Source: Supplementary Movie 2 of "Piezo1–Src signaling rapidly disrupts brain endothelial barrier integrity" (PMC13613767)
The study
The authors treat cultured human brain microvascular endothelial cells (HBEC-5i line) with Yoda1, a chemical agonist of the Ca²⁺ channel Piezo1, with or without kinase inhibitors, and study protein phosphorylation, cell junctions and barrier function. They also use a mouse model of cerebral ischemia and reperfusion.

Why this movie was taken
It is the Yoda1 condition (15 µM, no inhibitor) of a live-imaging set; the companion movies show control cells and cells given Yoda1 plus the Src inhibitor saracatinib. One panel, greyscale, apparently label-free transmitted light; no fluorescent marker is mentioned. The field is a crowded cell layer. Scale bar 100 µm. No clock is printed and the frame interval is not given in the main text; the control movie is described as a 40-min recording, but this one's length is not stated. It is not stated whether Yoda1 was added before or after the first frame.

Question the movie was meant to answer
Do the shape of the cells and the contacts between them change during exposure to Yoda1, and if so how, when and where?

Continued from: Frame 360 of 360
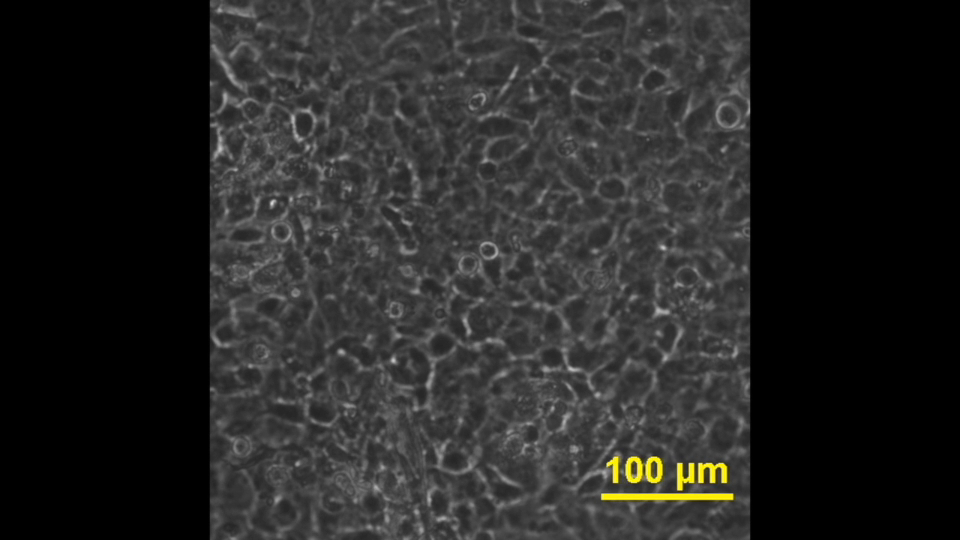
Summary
Brain endothelial cells balance actomyosin tension against adhesion to neighbours and substrate. In other endothelia Yoda1 raises Ca²⁺ and draws VE-cadherin out of junctions [PMC6600969, PMC7948745], though no molecule is visible here. The crowded HBEC-5i layer barely changed through frame 5. By frames 17–28 individual cells were rounding and a long process had lost its upper part; from about frame 41 neighbours broadened, and pale, smooth patches opened between some rounding cells. One, in the lower right cluster, opened at about frames 62–78 to roughly 15 µm and narrowed to about 8 µm by frame 233. A small angular cell in the upper left stayed compact from frame 50 to 360. The lobed cell right of centre drew in steadily from about frame 233, closed into a ring by 290–301 and settled near 19–20 µm. Remodelling ran both ways, without coordinated retraction. Loose bodies moved over the sheet, including one sphere followed from frame 82 and a ring that crossed over 200 µm at frames 285–323. At 40 min for 360 frames, as the control's length suggests, one frame is about 6.7 s.

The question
The movie answers it partly. Cell shape changes locally and asynchronously: compare frames 1 and 28 for early rounding, 28 and 115 for the upper-left compact cell, and 233 and 301 for the lobed cell. Contacts are rearranged, and the pale patches (frames 54 and 115) are candidate gaps, but thin cytoplasm would look the same and I saw no sheet-wide separation. The legend of the companion movie describes retraction and gap formation with Yoda1; here I can support local rounding, and gaps only as a possibility. The control layer is not still either: it loses resemblance to its own first frame at least as much as this one, and cells round in it too. With overall contrast allowed for, compact dark cell profiles rose about 1.7–2.4-fold here, against 1.1–1.3-fold in the control and 1.0–1.4-fold with saracatinib. That is suggestive of extra rounding, but each condition is one field, the starting counts differ, and border contrast and sharpness fall late in this movie. A Piezo1 or Src effect is therefore not established.

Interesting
1. A large rounded profile at the upper right edge, about 35 µm tall and cut by the field's border at frame 1, shows an inner contour by frame 78 that is a bright ring about 19–20 µm wide from frame 301. It could be a cell condensing within its former space or one cell engulfed by another; confidence is moderate in the condensation, low in its cause. Membrane and nuclear dyes with confocal stacks would distinguish these.

2. A dark spindle left of centre, beside the early long process, shortens from about 55 µm at frame 115 to 40 µm at 211 and 20–25 µm at 360. This suggests process retraction; confidence is moderate because focus may hide its ends. LifeAct imaging with ROCK or myosin inhibition would test it.

3. The striated band is discernible at frame 1, sharper at 188–233 and still present at 360. It may be stable aligned cells or fibres (moderate confidence in persistence, low in identity). Actin and matrix staining would identify it.

